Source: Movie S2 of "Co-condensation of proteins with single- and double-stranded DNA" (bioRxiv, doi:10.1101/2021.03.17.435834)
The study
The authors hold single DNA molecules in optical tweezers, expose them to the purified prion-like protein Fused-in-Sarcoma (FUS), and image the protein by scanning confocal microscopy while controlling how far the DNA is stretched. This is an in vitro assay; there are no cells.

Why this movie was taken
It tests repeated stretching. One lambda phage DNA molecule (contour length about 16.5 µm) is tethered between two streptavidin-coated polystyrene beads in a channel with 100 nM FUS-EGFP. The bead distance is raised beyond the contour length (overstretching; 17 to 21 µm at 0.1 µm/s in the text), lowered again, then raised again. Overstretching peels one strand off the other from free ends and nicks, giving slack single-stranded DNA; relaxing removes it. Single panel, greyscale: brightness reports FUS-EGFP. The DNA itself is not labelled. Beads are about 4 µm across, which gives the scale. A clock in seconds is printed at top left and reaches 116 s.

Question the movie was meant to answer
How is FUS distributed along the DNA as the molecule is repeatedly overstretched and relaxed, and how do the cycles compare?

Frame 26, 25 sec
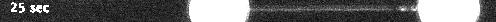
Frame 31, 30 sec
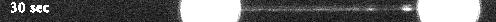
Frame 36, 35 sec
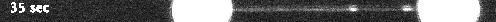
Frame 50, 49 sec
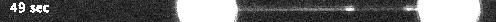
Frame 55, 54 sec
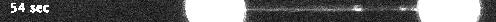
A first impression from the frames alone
FUS condensates form, dissolve and re-form at nearly the same place and bead travel. Seen: two FUS puncta flanking a dim stretch build up by 28-35 s. They are gone by 67 s, leaving an even coat through 88 s, and return by 98-103 s. The dim stretch first opens at almost the same bead position in both cycles (24 s and 94 s, within roughly 0.1-0.2 µm by eye). Inference: condensation follows slack single strand, with no obvious FUS remnant or DNA damage making the second opening easier or harder. This is the main answer to the movie's question, but it is one molecule with one complete reversal.

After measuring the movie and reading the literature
FUS droplets on DNA dissolve and re-form
On one DNA molecule pulled twice, droplets of the protein FUS form, vanish on relaxing and form again beside the same break, as the authors already report, although they vanish at a clearly shorter stretch than they formed and settle about half a micrometre from their first places.

This movie cannot test three things the reader's inference needs: which strand FUS sits on, whether the DNA was damaged, and what the cycle looks like without FUS. Only FUS is labelled, no force trace is given, and there is one molecule with two stretches and one relaxation.

Within that limit the observation is confirmed. Overstretching peels a strand from a break in the DNA, and FUS gathers at the borders of the dim stretch that opens. The opening happens in the same zone in 2 of 2 stretches, at 170 and about 169-172 px bead separation, or within about 0.2 µm. On the one relaxation the left punctum falls from nine noise units at frame 65 to one at frame 68.

Several measurements go against 'same place and bead travel'. In the holds both puncta settle about half a micrometre nearer the moving bead in cycle 2, with the other bead fixed. The second stretch leads the first by 0.3-0.6 µm midway, then converges. 'No remnant' is also weaker than I first wrote: near the nick FUS is 1.07-1.09 of its flank while relaxed against 0.94 before, then 0.84, and the bead edge rises from 0.73 to 0.91 and 1.06 beside glare. I neither claim nor exclude a remnant.

The largest effect is between stretching and relaxing. At 158-164 px, dim columns number 7-12 in 4 of 4 relaxing frames and none in 5 of 5 stretching frames. The gap closes about 1.3 µm below where it opened. FUS therefore follows the open gap, presumably peeled strand, rather than bead distance. Delayed reannealing is the ordinary explanation: short protein-free duplexes peel near 62 pN and re-pair near 24 pN (PMC4081069). FUS may add to it, as its condensates creep, hold fragments and delay rupture, but this is untested for relaxation.

Movies S1 and S3 show puncta beside dim stretches (2 of 2) but never relax; S5 concerns slack duplex.

The source paper reports the finding outright: condensates disappear completely and re-form at precisely the same locations with essentially the same dynamics. Fig 2A is this movie's kymograph with the nick marked. What I add is numerical: a half-micrometre offset that qualifies 'precisely', and a hysteresis that is visible in Fig 2A but that I found no passage discussing. The finding is real and already published, so I score it low.

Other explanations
(1) FUS condensates themselves delay reannealing: about 20% as main cause of hysteresis. For: condensates creep at 100 nM (Fig 3A), fragments stay attached (Fig 4), and FUS delays rupture (Fig S3). Against: bare duplexes already show hysteresis. Needed test, FUS-free relaxation, cannot be run.
(2) Memory, remnant or new damage makes cycle 2 easier: about 12%. For: cycle 2 leads by 0.3-0.6 µm at 180-186 px, settles shifted, and weak excess FUS is seen near the nick and at the bead edge. Against: same onset; convergence at 188 px; the nick excess is gone at frames 85-89; cycle 1 coat was still filling. One pair of ramps cannot decide.
(3) The right punctum is the short terminal fragment peeled from both sides, its last contact differing between cycles: about 50% as reason for the shift. For: a streak from the bead joins it in both cycles (a check kymograph); in cycle 2 the stretch between it and the bead is dim, about 0.6 of coat. Against: strand ends are unlabelled; bead glare overlaps.
(4) Drift, spliced frames, display: under 2%. The bead is fixed in the holds, no ramp or hold frames are duplicated, and the change reverses. Bleaching would not restore puncta.

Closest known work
Nearest: the source preprint 10.1101/2021.03.17.435834 (opened): same molecule, same claim, stated and plotted. What is left as new is only the numbers: about 0.5 µm offset and about 1.3 µm hysteresis in one molecule. PMC4081069 (opened, hysteresis passages): protein-free 64 bp duplex peels at about 62 pN, reanneals at about 24 pN and returns to the original curve; same reversible hysteretic peeling, but short DNA, no FUS, no imaging. PMC13255724, RPA-ssDNA co-condensation, and PMC4652220, SSB condensing ssDNA (neither opened, openings only): related proteins. PMC2775334 tried, not in the open collection. My searches did not return a journal version of the preprint.

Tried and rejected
A threshold gap segmentation was noisy in single frames and was replaced by fixed-zone intensity, centroids and a count of dim columns. Residual FUS at the nick and at the bead edge was retested against local flank: weak excess, neither shown nor excluded, so the earlier 'no localised remnant' is withdrawn. Drift and duplicated frames excluded. New damage not adopted: onset unchanged.

